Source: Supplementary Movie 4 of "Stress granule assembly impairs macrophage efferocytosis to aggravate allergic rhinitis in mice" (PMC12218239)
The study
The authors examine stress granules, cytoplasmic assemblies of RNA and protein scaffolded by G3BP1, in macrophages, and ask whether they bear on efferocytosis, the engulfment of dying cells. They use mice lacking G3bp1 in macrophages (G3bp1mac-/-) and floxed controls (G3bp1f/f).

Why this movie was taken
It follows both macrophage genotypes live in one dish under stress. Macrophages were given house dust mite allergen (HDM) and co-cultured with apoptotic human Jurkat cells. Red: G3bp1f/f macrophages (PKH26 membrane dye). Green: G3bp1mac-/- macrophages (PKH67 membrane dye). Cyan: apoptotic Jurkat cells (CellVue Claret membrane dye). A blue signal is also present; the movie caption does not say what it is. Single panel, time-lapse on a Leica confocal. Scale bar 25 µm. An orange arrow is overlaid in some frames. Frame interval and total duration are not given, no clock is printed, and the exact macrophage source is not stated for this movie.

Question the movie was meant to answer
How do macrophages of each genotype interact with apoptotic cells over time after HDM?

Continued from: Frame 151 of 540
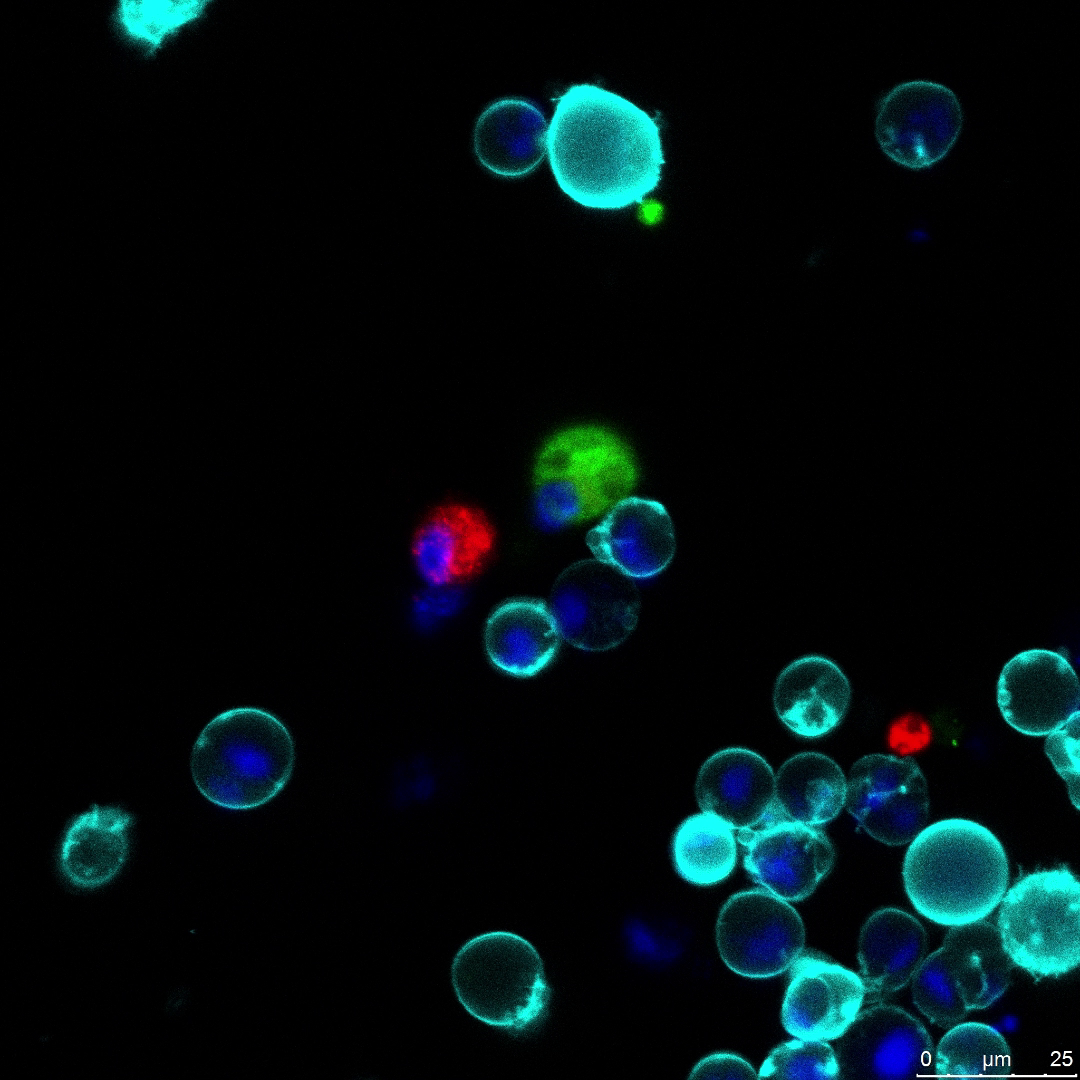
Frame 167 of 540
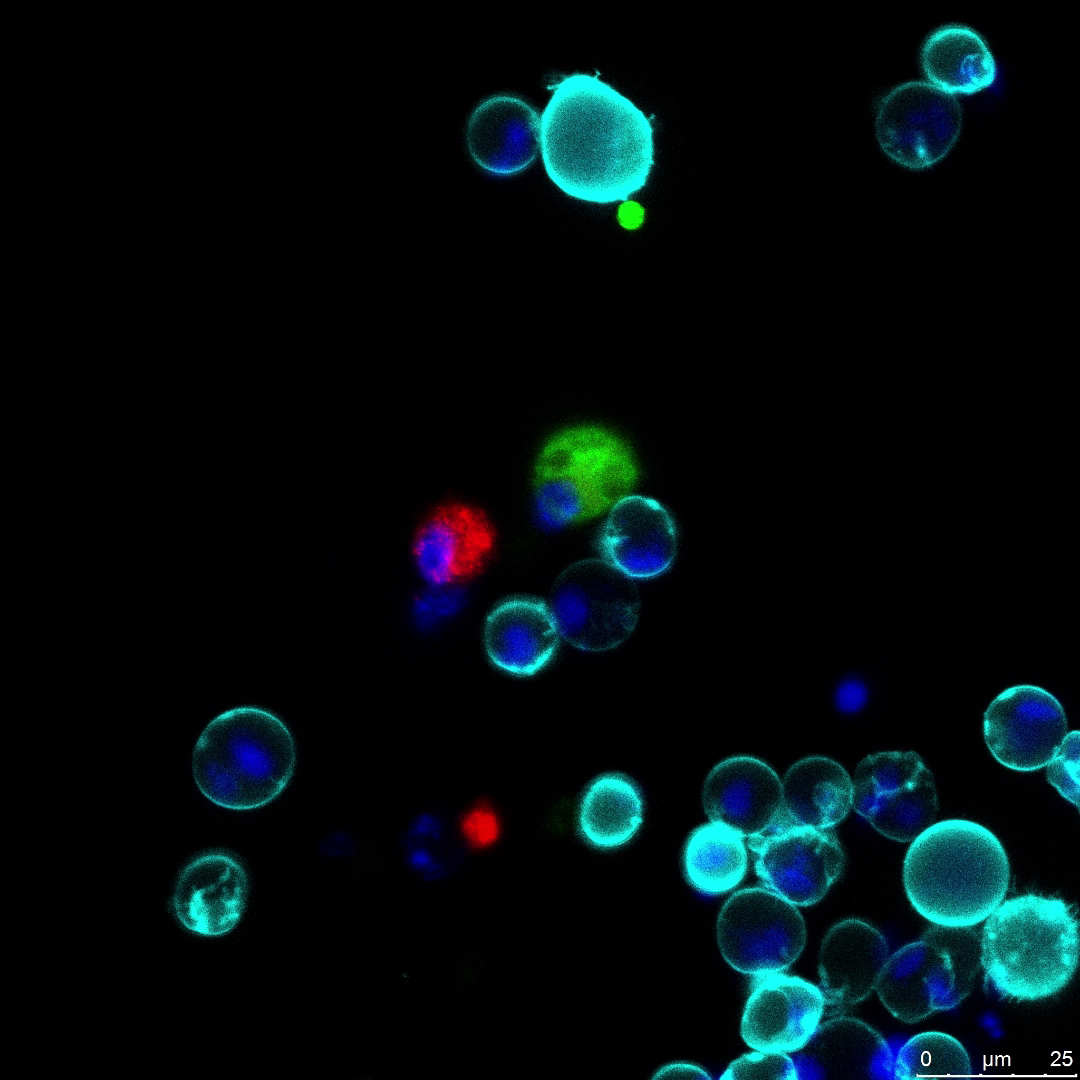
The knockout macrophage keeps its long-lasting contact, but that contact now looks looser than a locked phagocytic synapse. The Jurkat cell's bulge is no longer distinct, and its unidentified signal has shifted to the side away from the macrophage, so the cell has most likely rolled in place, although internal rearrangement or loss of the bulge is possible. Its Claret-labelled rim stays closed, with no PKH67-labelled cup and no Claret inside the macrophage. This weakens the previous note's suggestion that a stable bulge marked a stalled step after binding.

Around it, loose prey is again exchanged while the linked Jurkat group largely holds together, its members shifting in slightly different directions, as expected of flexible adhesion under drift. The small PKH67-positive body has moved with the large Jurkat cell it touches, so it is probably stuck debris. The control and its attached Claret-poor body are unchanged, leaving no engulfment to compare between genotypes.

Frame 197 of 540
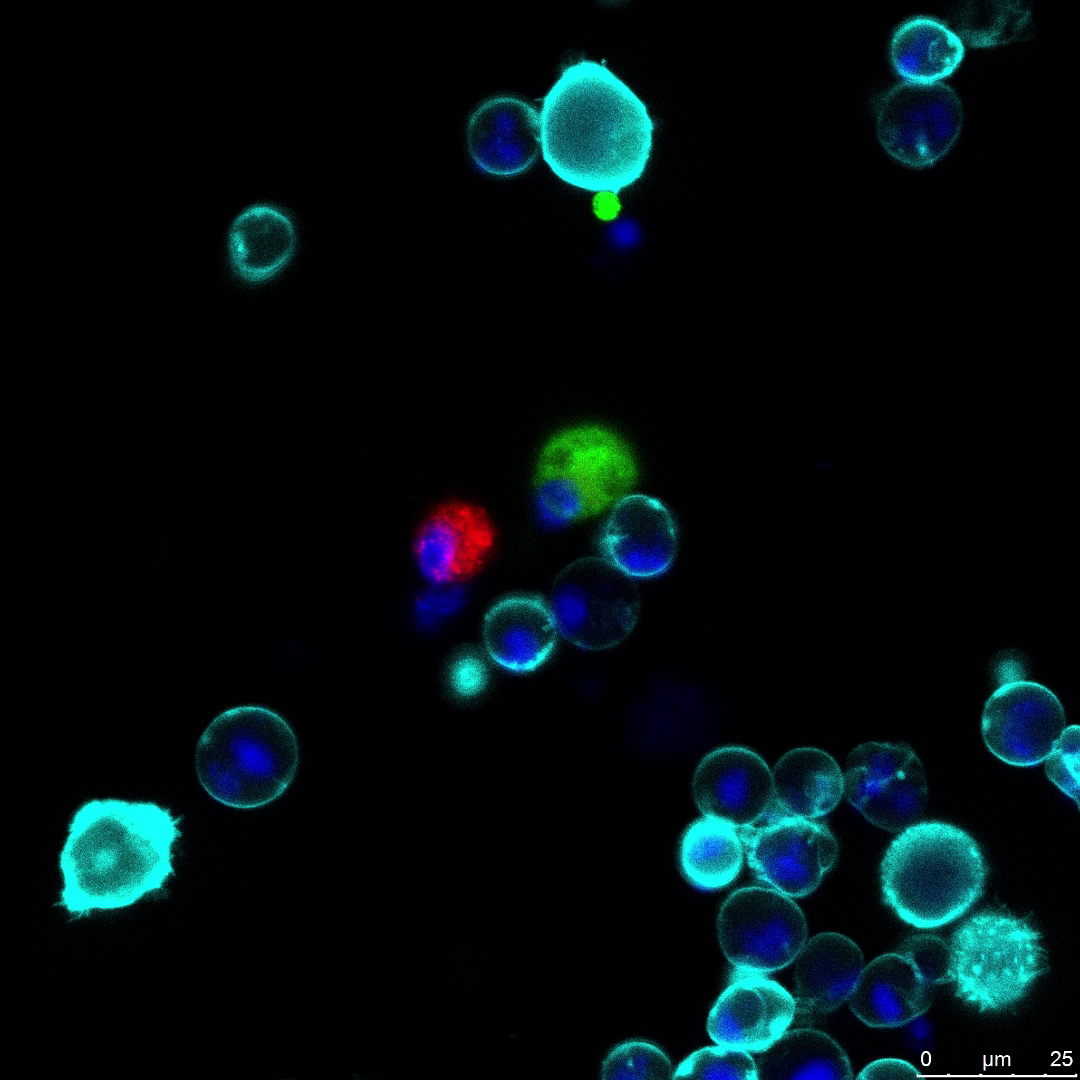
Neither macrophage advances toward engulfment, although prey keeps arriving within a few micrometres. The Jurkat cell touching the knockout holds its position, and its unidentified signal stays on the same side, so the earlier rolling has not continued. Its Claret-labelled rim is still closed, with no PKH67-labelled cup. A small Claret-positive body settles briefly against that cell's far side and is then gone, with no Claret appearing in either macrophage, so it probably drifted off.

The contacted cell and the two Jurkat cells below it move by less than about 1 µm, but the linked group, far from any macrophage, is almost as steady, with a shift of about 1 µm. Only cells farther out in that cluster, including the large round one, slide by roughly 4–5 µm. Prey can therefore hold still on the dish or on one another without a macrophage, so the stability of the contact need not come from receptors.

The small PKH26-positive body has gone, consistent with loose debris. A large, angular, spiky Jurkat cell arrives far from both macrophages. The control still lacks clear contact with Claret-labelled prey, leaving the genotype comparison untested here.

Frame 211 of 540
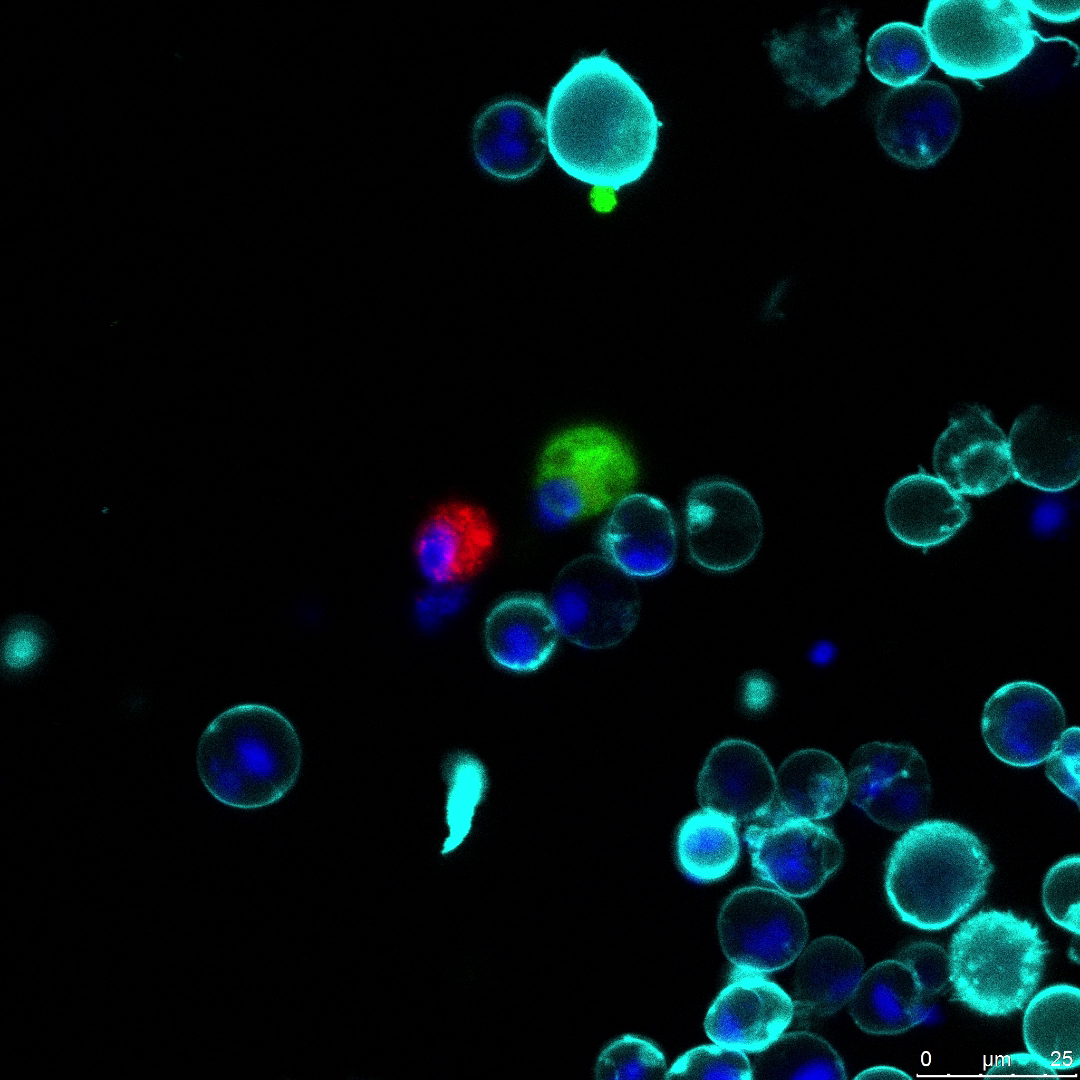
Neither macrophage moves into engulfment as one more wave of apoptotic prey passes. The knockout keeps its Jurkat contact almost unchanged, with the Claret-labelled rim closed and no PKH67-labelled cup. A newcomer with a bright membrane patch stops about 2 µm beyond that contacted cell, so it adds nearby prey but not a second macrophage contact. It shows almost none of the unidentified signal; if that marks DNA, its nucleus may be outside this plane or degraded.

The angular, spiky cell has gone, so its shape probably reflected a distorted apoptotic membrane and not firm spreading on the dish. A bright, tapered Claret-positive body appears below the control; it could be a torn fragment, or a drifting cell stretched by motion during the scan.

The PKH67-positive body stays with its large Jurkat cell while the loose body beside it disappears, supporting adhesion of debris to prey. The control still has only its attached Claret-poor body, so prey access remains unequal.

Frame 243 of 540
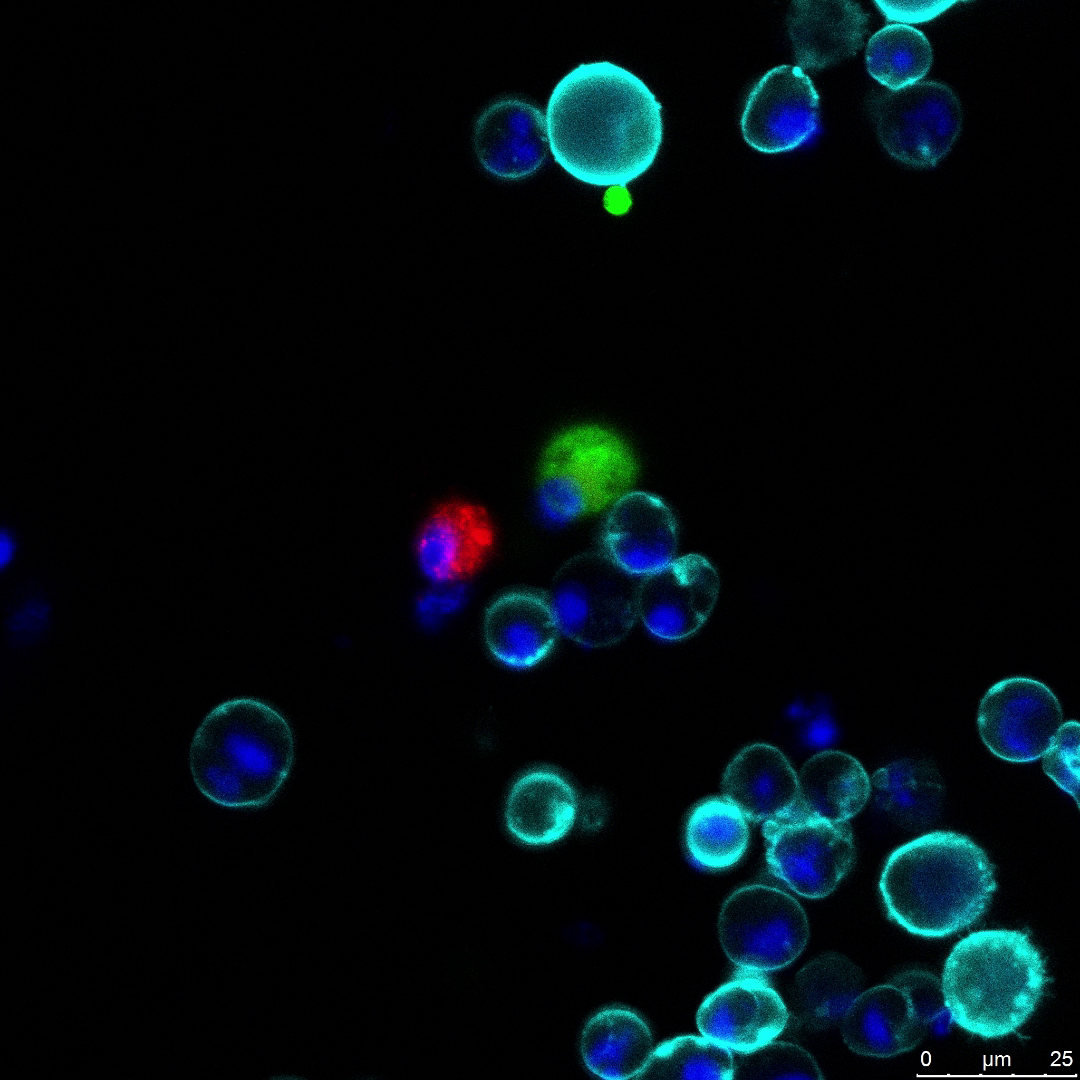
Apoptotic prey is accumulating beside the knockout macrophage by sticking to other prey, while neither macrophage visibly engulfs anything. The Jurkat cell with the bright membrane patch appears to have shifted about a cell's width, away from the macrophage, and now touches both the contacted cell and the faint cell below it. It then stays put through the next exchange of loose prey, so it has probably adhered. Its unidentified signal is now distinct on one side. If this is the same cell, it probably rolled, favouring the earlier idea that its nucleus lay out of plane over degradation; a replacement cell can't be ruled out.

The knockout still touches only its original target, whose Claret-labelled rim remains closed with no PKH67-labelled cup. A growing prey cluster therefore doesn't mean better capture. Elsewhere, a linked trio shifts and then disappears, so cells that adhere to one another can still be carried away. The control keeps its Claret-poor body but gains no clear contact with Claret-labelled prey.

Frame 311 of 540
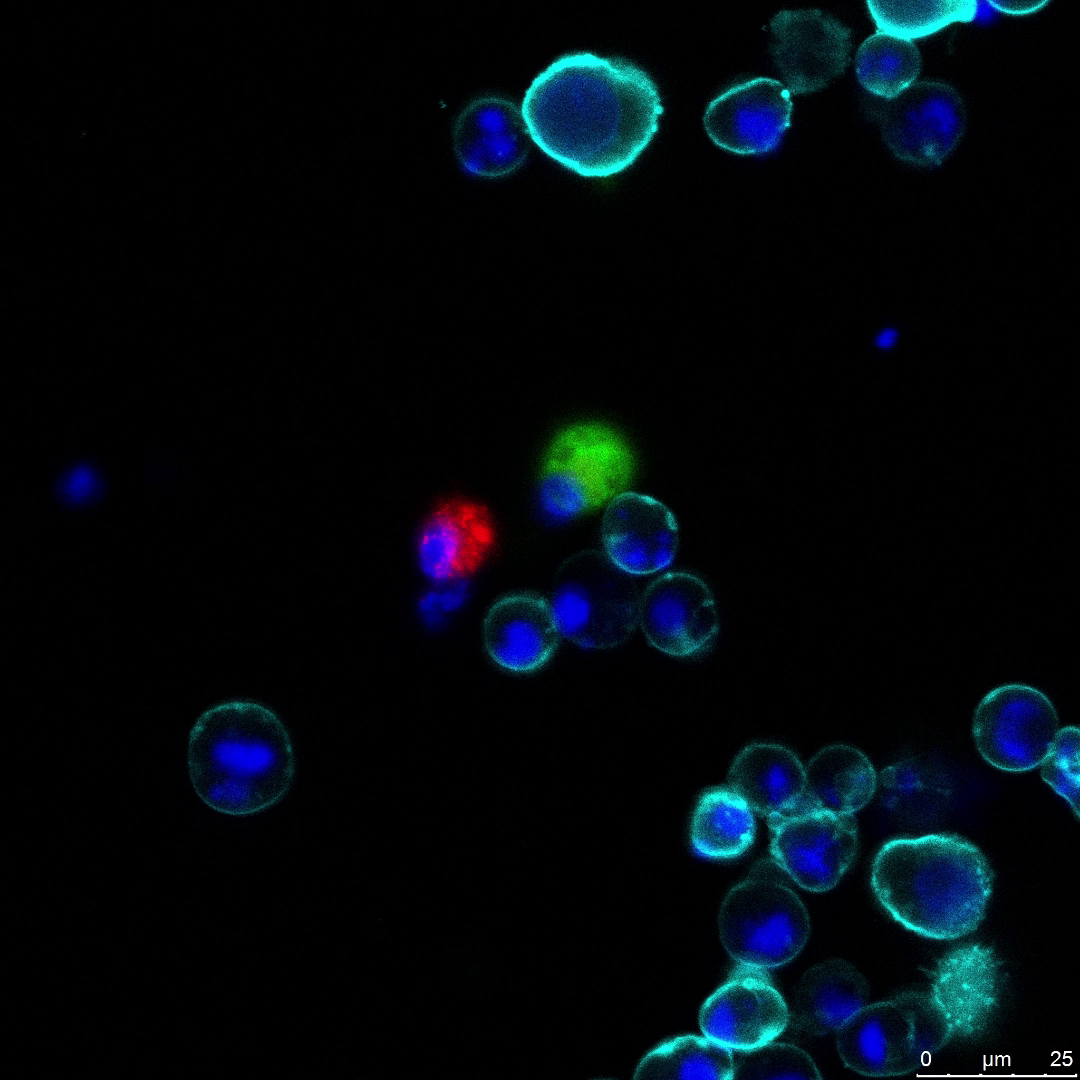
The knockout macrophage meets more prey but again fails to keep it. A joined pair of Jurkat cells with a bright Claret-positive fragment arrives against or very near its upper flank, then is gone by the next scene. No Claret appears inside the macrophage and no PKH67-labelled cup forms, so the pair almost certainly drifted away. The brief meeting offered little time for receptor engagement and actin remodelling.

The original target stays, its Claret-labelled rim closed. Its unidentified signal now looks more divided; if it marks DNA, this could be nuclear fragmentation, but rolling would also expose different lobes. The neighbouring patch-bearing cell remains attached to the prey cluster while its bright patch swings to the far side and the cell looks rounder, which favours rolling.

The PKH67-positive body under the large Jurkat cell shrinks to a faint trace as that cell changes profile, so it may have moved out of plane; uptake by the dying cell is unlikely. The control and its Claret-poor body are essentially unchanged, leaving no genotype difference in engulfment.

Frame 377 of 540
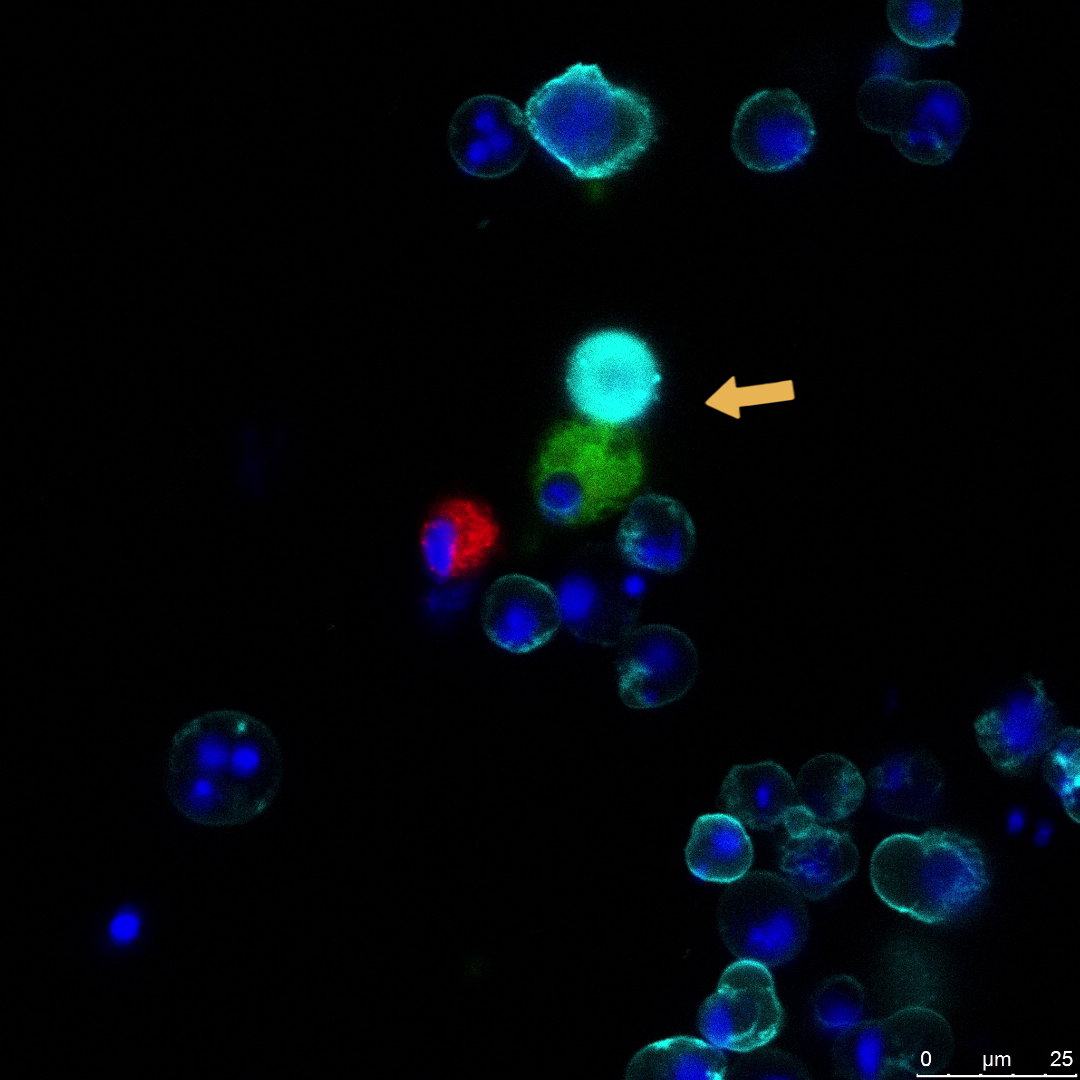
The knockout macrophage now meets a new, strongly Claret-labelled Jurkat cell, and this contact is the best candidate yet for recognition. The prey appears abruptly against its upper edge, so drift probably delivered it; the macrophage sends out no visible pseudopod beforehand. The PKH67-labelled edge meets the prey over a short stretch, but no cup climbs its sides and no Claret is seen inside. This is contact or early tethering, not yet engulfment. Claret fills the prey's profile instead of outlining it, which could mean dye reached internal membranes as the dying cell became leaky, very heavy labelling, or simply a section through the cap of the cell.

Just before this, the knockout looked broader and many Jurkat rims turned patchy together, pointing to a focus change and not spreading or membrane breakdown. The PKH67-positive body under the large Jurkat cell is still only a blurred glow, as expected if it lies out of this plane. The original target remains outside, and the control still has no clear contact with Claret-labelled prey.

